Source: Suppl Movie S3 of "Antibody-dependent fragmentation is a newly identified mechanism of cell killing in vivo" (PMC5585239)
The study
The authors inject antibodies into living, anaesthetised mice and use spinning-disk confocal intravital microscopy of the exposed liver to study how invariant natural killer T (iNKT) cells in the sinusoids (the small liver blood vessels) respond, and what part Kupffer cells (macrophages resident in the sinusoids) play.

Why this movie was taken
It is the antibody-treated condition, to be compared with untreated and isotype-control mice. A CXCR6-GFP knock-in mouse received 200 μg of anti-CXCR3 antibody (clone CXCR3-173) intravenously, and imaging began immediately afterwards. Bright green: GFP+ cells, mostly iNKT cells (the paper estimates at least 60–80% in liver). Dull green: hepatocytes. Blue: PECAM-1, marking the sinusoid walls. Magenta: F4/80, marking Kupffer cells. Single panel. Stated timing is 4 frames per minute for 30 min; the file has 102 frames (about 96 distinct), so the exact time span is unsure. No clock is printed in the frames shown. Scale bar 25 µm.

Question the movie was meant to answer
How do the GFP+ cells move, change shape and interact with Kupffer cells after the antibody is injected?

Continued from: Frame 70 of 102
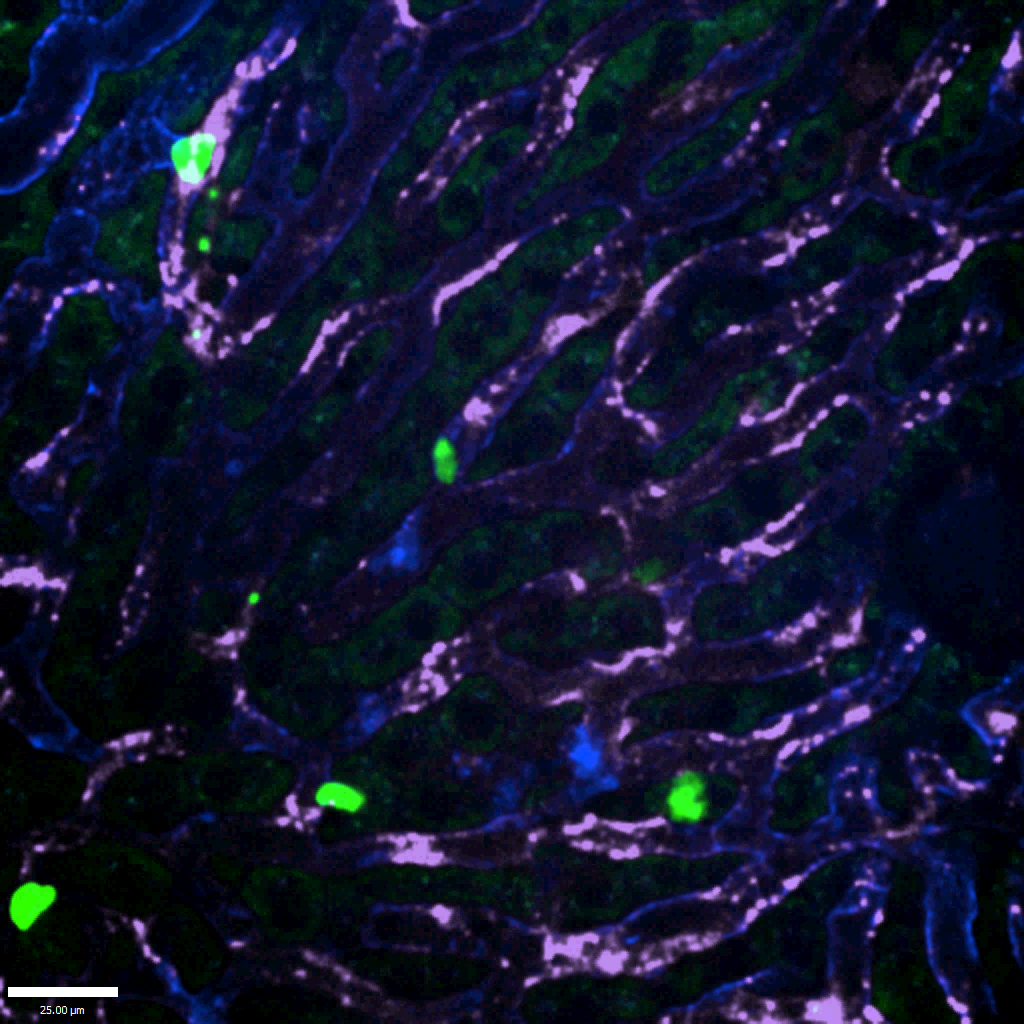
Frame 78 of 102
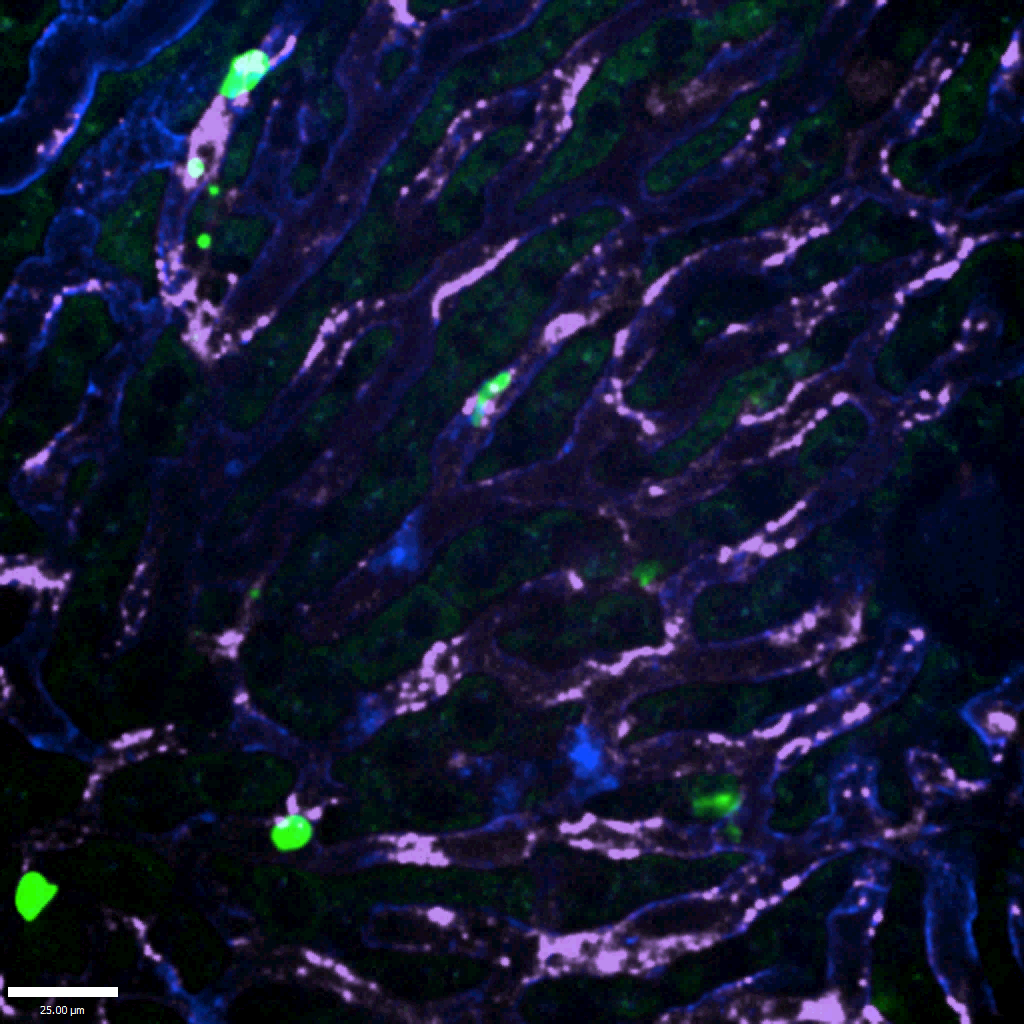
GFP+ cells continue to crawl over and back onto Kupffer cells, so these contacts remain mostly passing grips. The upper-left cell moves off the piece it had covered and travels about 23 µm along the F4/80+ surface, roughly 11 µm/min at the stated timing. The compact lobe reappears where it was, so it was only hidden. The cell neither reclaimed it nor was held there, which suggests the fragment is firmly bound to, or inside, the macrophage.

The cell that earlier squeezed past its Kupffer cell does return: it moves about 18 µm into the F4/80 signal and becomes narrow and segmented. It is probably squeezing between macrophage and vessel wall, though overlap could also mean early uptake; its exit would distinguish these.

The lowest cell turns and rounds up as it passes the F4/80+ spot, moving about 14 µm without visible tearing. The multi-lobed cell flattens and dims with a small satellite, perhaps leaving focus, so shedding is uncertain. The lower-left cell barely moves.

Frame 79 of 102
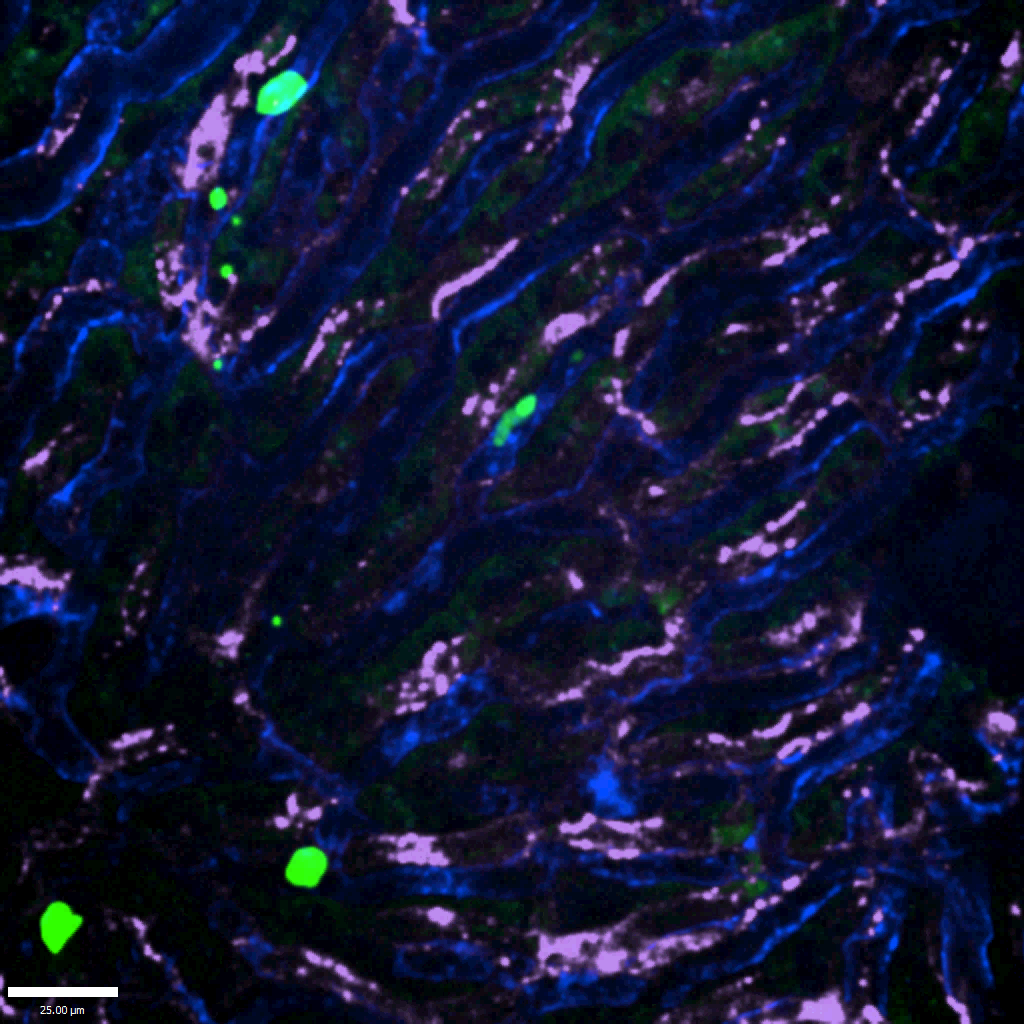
The GFP+ cells have not let go of their Kupffer cells here. The GFP+ cells and fragments, together with the PECAM-1 vessel walls, jump about 8–9 µm in one direction, while the F4/80 pattern stays put. Lymphocytes and endothelium cannot migrate in step, so the liver has moved. Only GFP and PECAM-1 were imaged afresh; the F4/80 picture is carried over from before the shift, so GFP–F4/80 contact cannot be read from this frame.

Relative to the other GFP+ objects, real change is small. The upper-left cell advances about 4 µm and smooths into an oval, and the lowest cell shifts about 2 µm. With the F4/80 picture off it, the segmented cell still has a bright front and a dimmer, narrower rear joined by a waist. Its pinched shape is therefore real, which favours squeezing past the macrophage, though it has not yet progressed. The multi-lobed cell fades, probably with focus.

The upper-left lobe and its specks keep their spacing. Two tiny GFP+ specks look newly exposed, but shifted back they match specks already present: one near the lobe, and one held in the lower F4/80+ cluster since the start and masked by it.

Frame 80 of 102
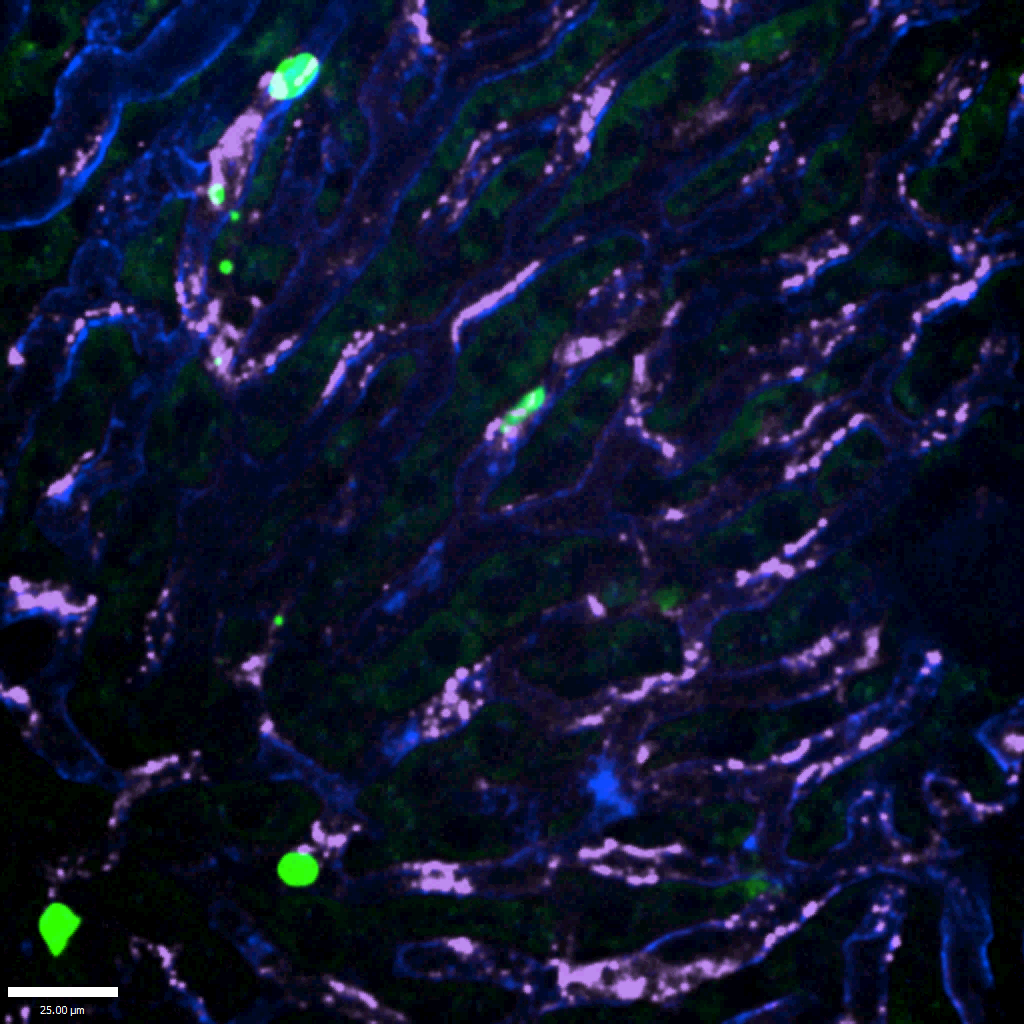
The GFP+ cells and their retained fragments are back in register with the Kupffer cells, and the contacts have survived. F4/80 has now been imaged afresh and its pattern sits about 7 µm away, following the GFP and PECAM-1 signals, while the fragments barely move. This confirms that the tissue moved between channel exposures and that no cell was released.

The compact upper-left lobe again sits at the edge of its Kupffer cell. The tiny speck of the lower F4/80+ cluster again lies within strong F4/80 signal and is barely visible there, a fragment already held and masked rather than fresh shedding.

The upper-left cell is still crawling, advancing about 4–5 µm away from its lobe with F4/80 signal overlapping it. The segmented cell moves on about 3 µm, so that most of its length now lies beyond the F4/80+ pieces that had flanked its waist. This is what a cell squeezing past a macrophage process should do, and it weakens the case for uptake. The lowest cell flattens into an oval and shifts about 2 µm, beside the F4/80+ spot but not visibly held.

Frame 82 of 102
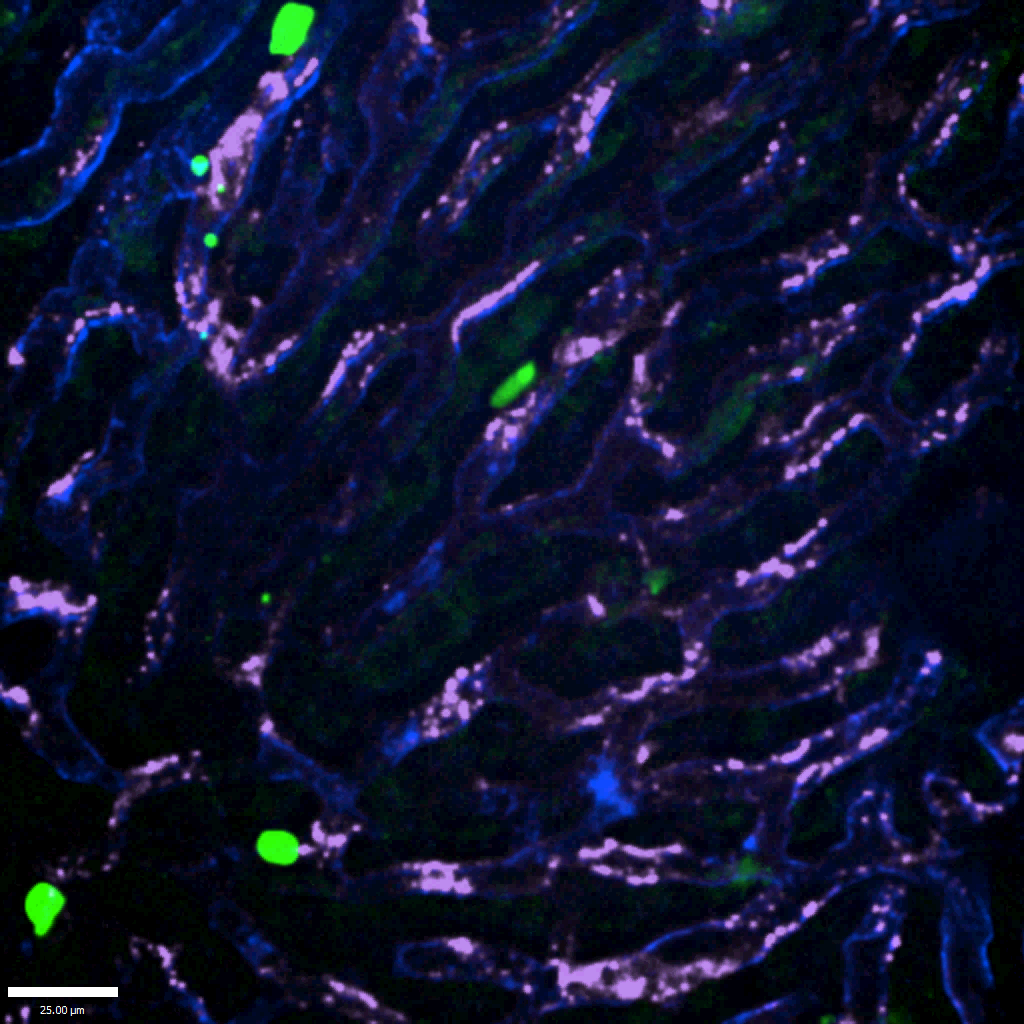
Tissue movement again carries the GFP+ population as a group, so the apparent separation from Kupffer cells is not a release. All the retained fragments shift about 6–8 µm together in two roughly equal steps while keeping their spacing, whereas F4/80 and PECAM-1 appear fixed only because neither has been imaged again. With the channels out of register, a GFP+ cell that seems to lie over hepatocytes has probably not left its sinusoid.

Against the fragments, the upper-left cell is still crawling: it moves another 5–6 µm away from its lobe, roughly 11 µm/min at the stated timing, and elongates. The lobe is not dragged along, so it remains uncoupled from its likely parent.

The segmented cell loses its waist and becomes one smooth rod about 14 µm long, brighter at its front, with little further travel. Having been pinched between F4/80+ pieces and then straightened beyond them, it has probably squeezed past the Kupffer process intact, without a visible piece left behind. The lowest cell shifts about 2 µm and the lower-left cell about 1 µm, with no new shedding visible.

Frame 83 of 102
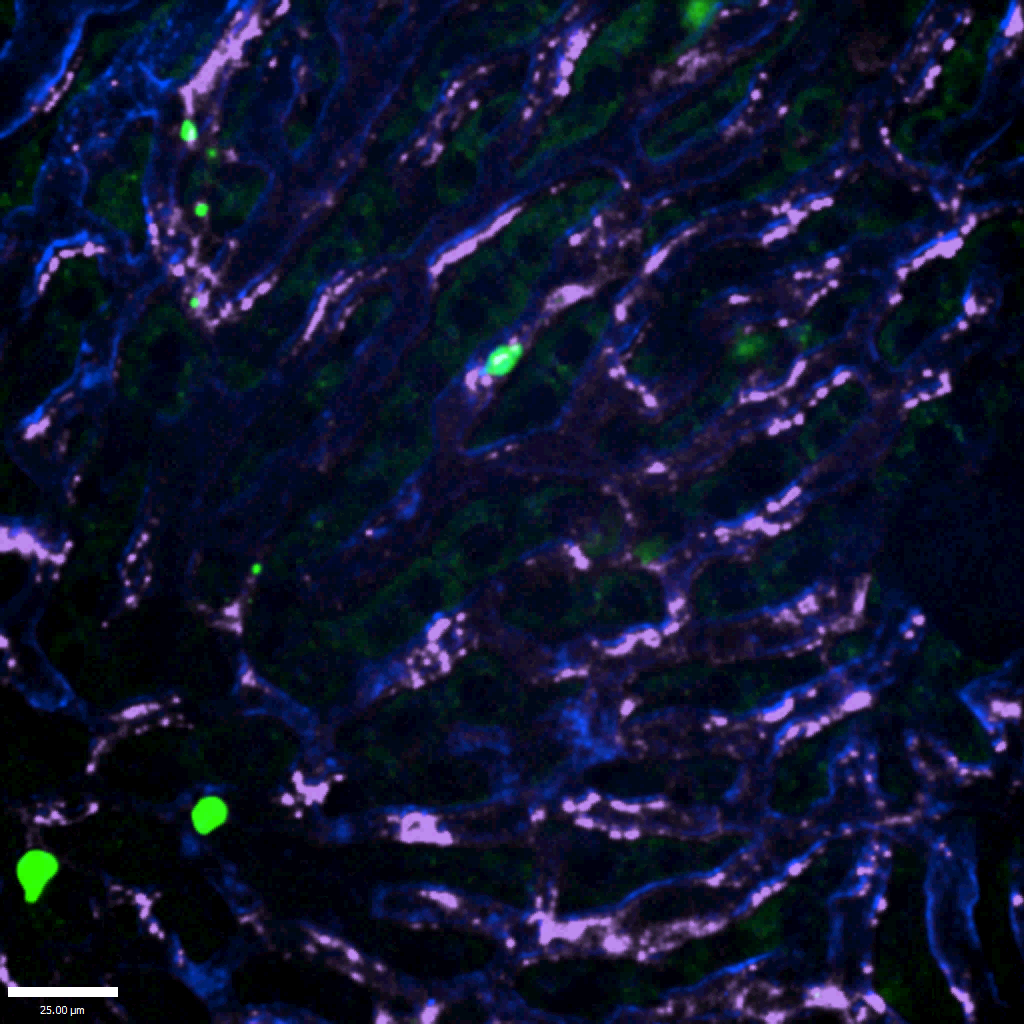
The lowest GFP+ cell is now clear of its Kupffer spot, so that contact was transient. Measured against the retained fragments, it is about 13–14 µm further on and rounded, with no visible tether or shed piece. At roughly 2 µm per frame before, this jump almost certainly spans a gap in the recording rather than a slip with flow: the whole tissue shifts about 11 µm, focus changes, and all channels are imaged afresh at once, out of their usual rhythm. Changes across this step therefore took an unknown time, probably a minute or more.

F4/80, PECAM-1 and GFP are now in register, so contacts can be read again. The upper-left lobe and its specks keep their spacing and lie along the Kupffer cell, which still holds them. The rod-shaped cell barely moves but shortens from about 14 to 10 µm, with F4/80 signal over its centre; it has stayed beside the Kupffer process, though uptake is not shown. The upper-left crawler has left the field, partly through tissue movement, and the lower-left cell hardly moves.

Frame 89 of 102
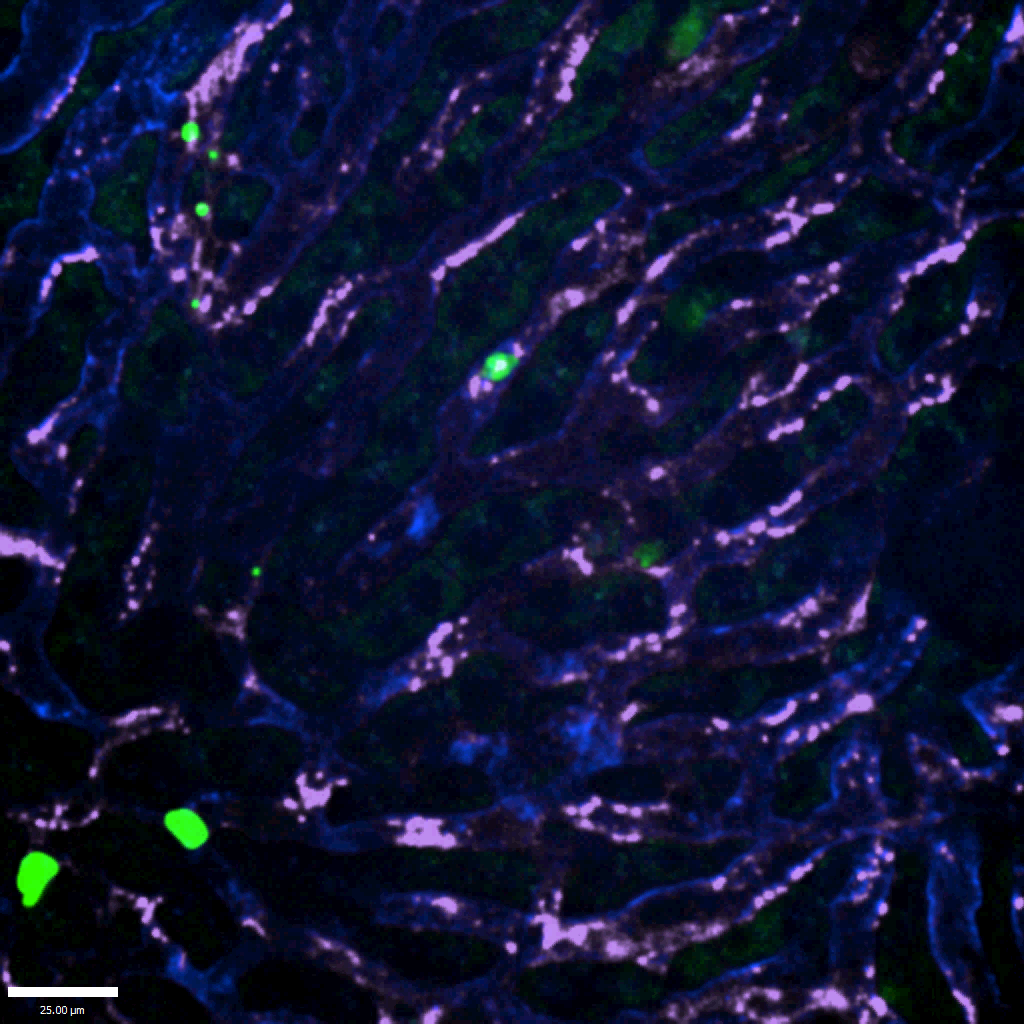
GFP+ cells are now moving little, and the one still crawling has slowed. The rounded cell that left its Kupffer spot advances about 6 µm, roughly 4 µm/min at the stated timing, then lengthens along its path as if repolarising, without a tether or shed piece. This steady, slow pace favours a gap between frames over a slip with flow for its previous jump. The lower-left cell keeps its blunt tail and barely moves. Waning motility is possible, but two cells are too few to show it.

The rod-shaped cell stays at its Kupffer process and shortens again, to about 7–8 µm, with F4/80 signal over its centre and GFP around it. It may be rounding against the process; an engulfed cell would more typically be ringed by F4/80, although turning end-on or leaving focus could look similar.

The upper-left lobe keeps its size, 4–5 µm across, and it and its specks keep their spacing, so the Kupffer cell still holds them and no breakdown is visible. Dim GFP+ cells shift or sharpen as focus changes, so their movements are uncertain.

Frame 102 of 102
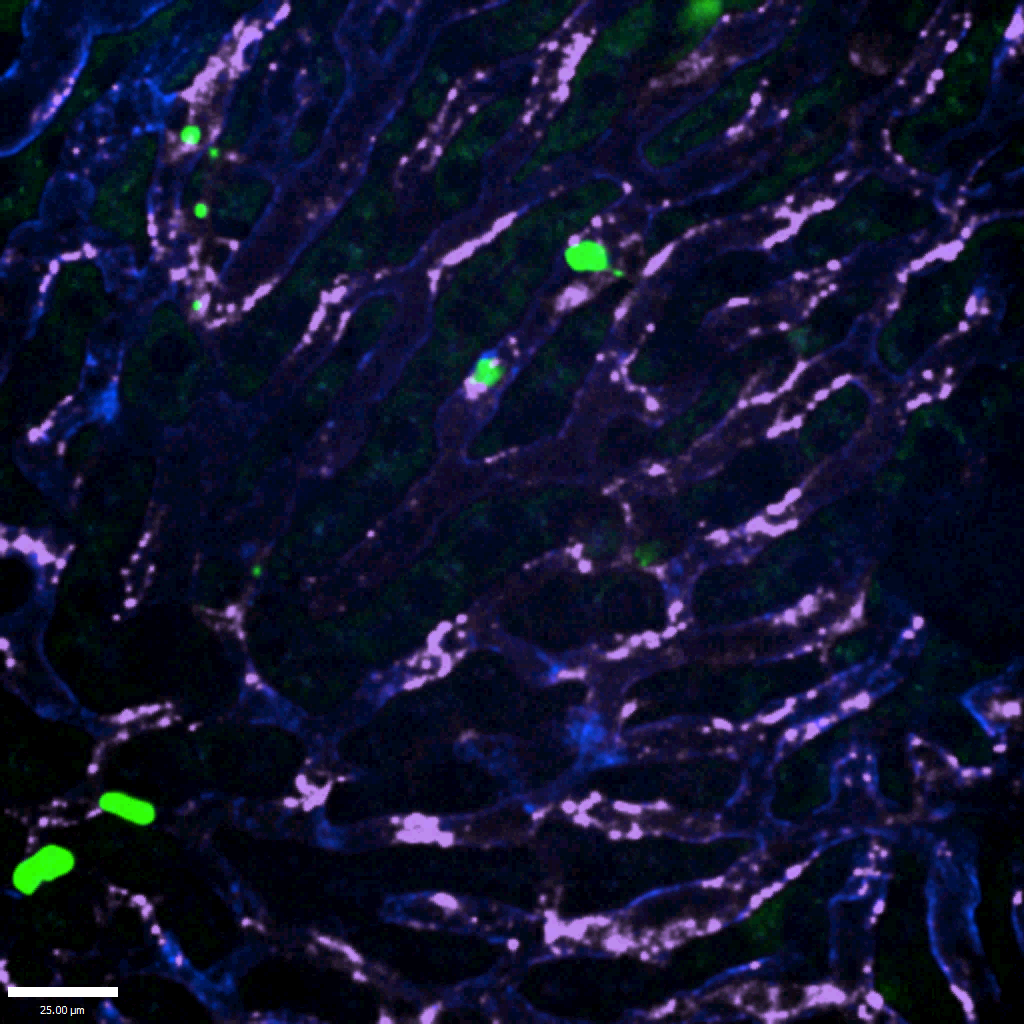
GFP+ cells are still patrolling at the end, so Kupffer contact and antibody have not caused general arrest. A dim cell progressively sharpens while moving about 27 µm through the sinusoids, roughly 8 µm/min at the stated timing, and reaches F4/80+ structures, a small trailing piece or tail tip close behind it. It was probably crawling up into focus, which weakens my suggestion of waning motility.

The rounded cell does repolarise: it narrows into a smooth rod about 13 µm long and advances about 14 µm, still only 4 µm/min, until its front meets an F4/80+ process. The lower-left cell stretches into two lobes with little net travel.

The docked cell shifts about 3 µm, and F4/80 signal now lies mainly at its margin, favouring surface contact over uptake. The retained fragments hold their positions, consistent with stable binding or internalisation. Fc-receptor grip remains a plausible but untested cause; only the control mice can tie this shedding to the antibody.

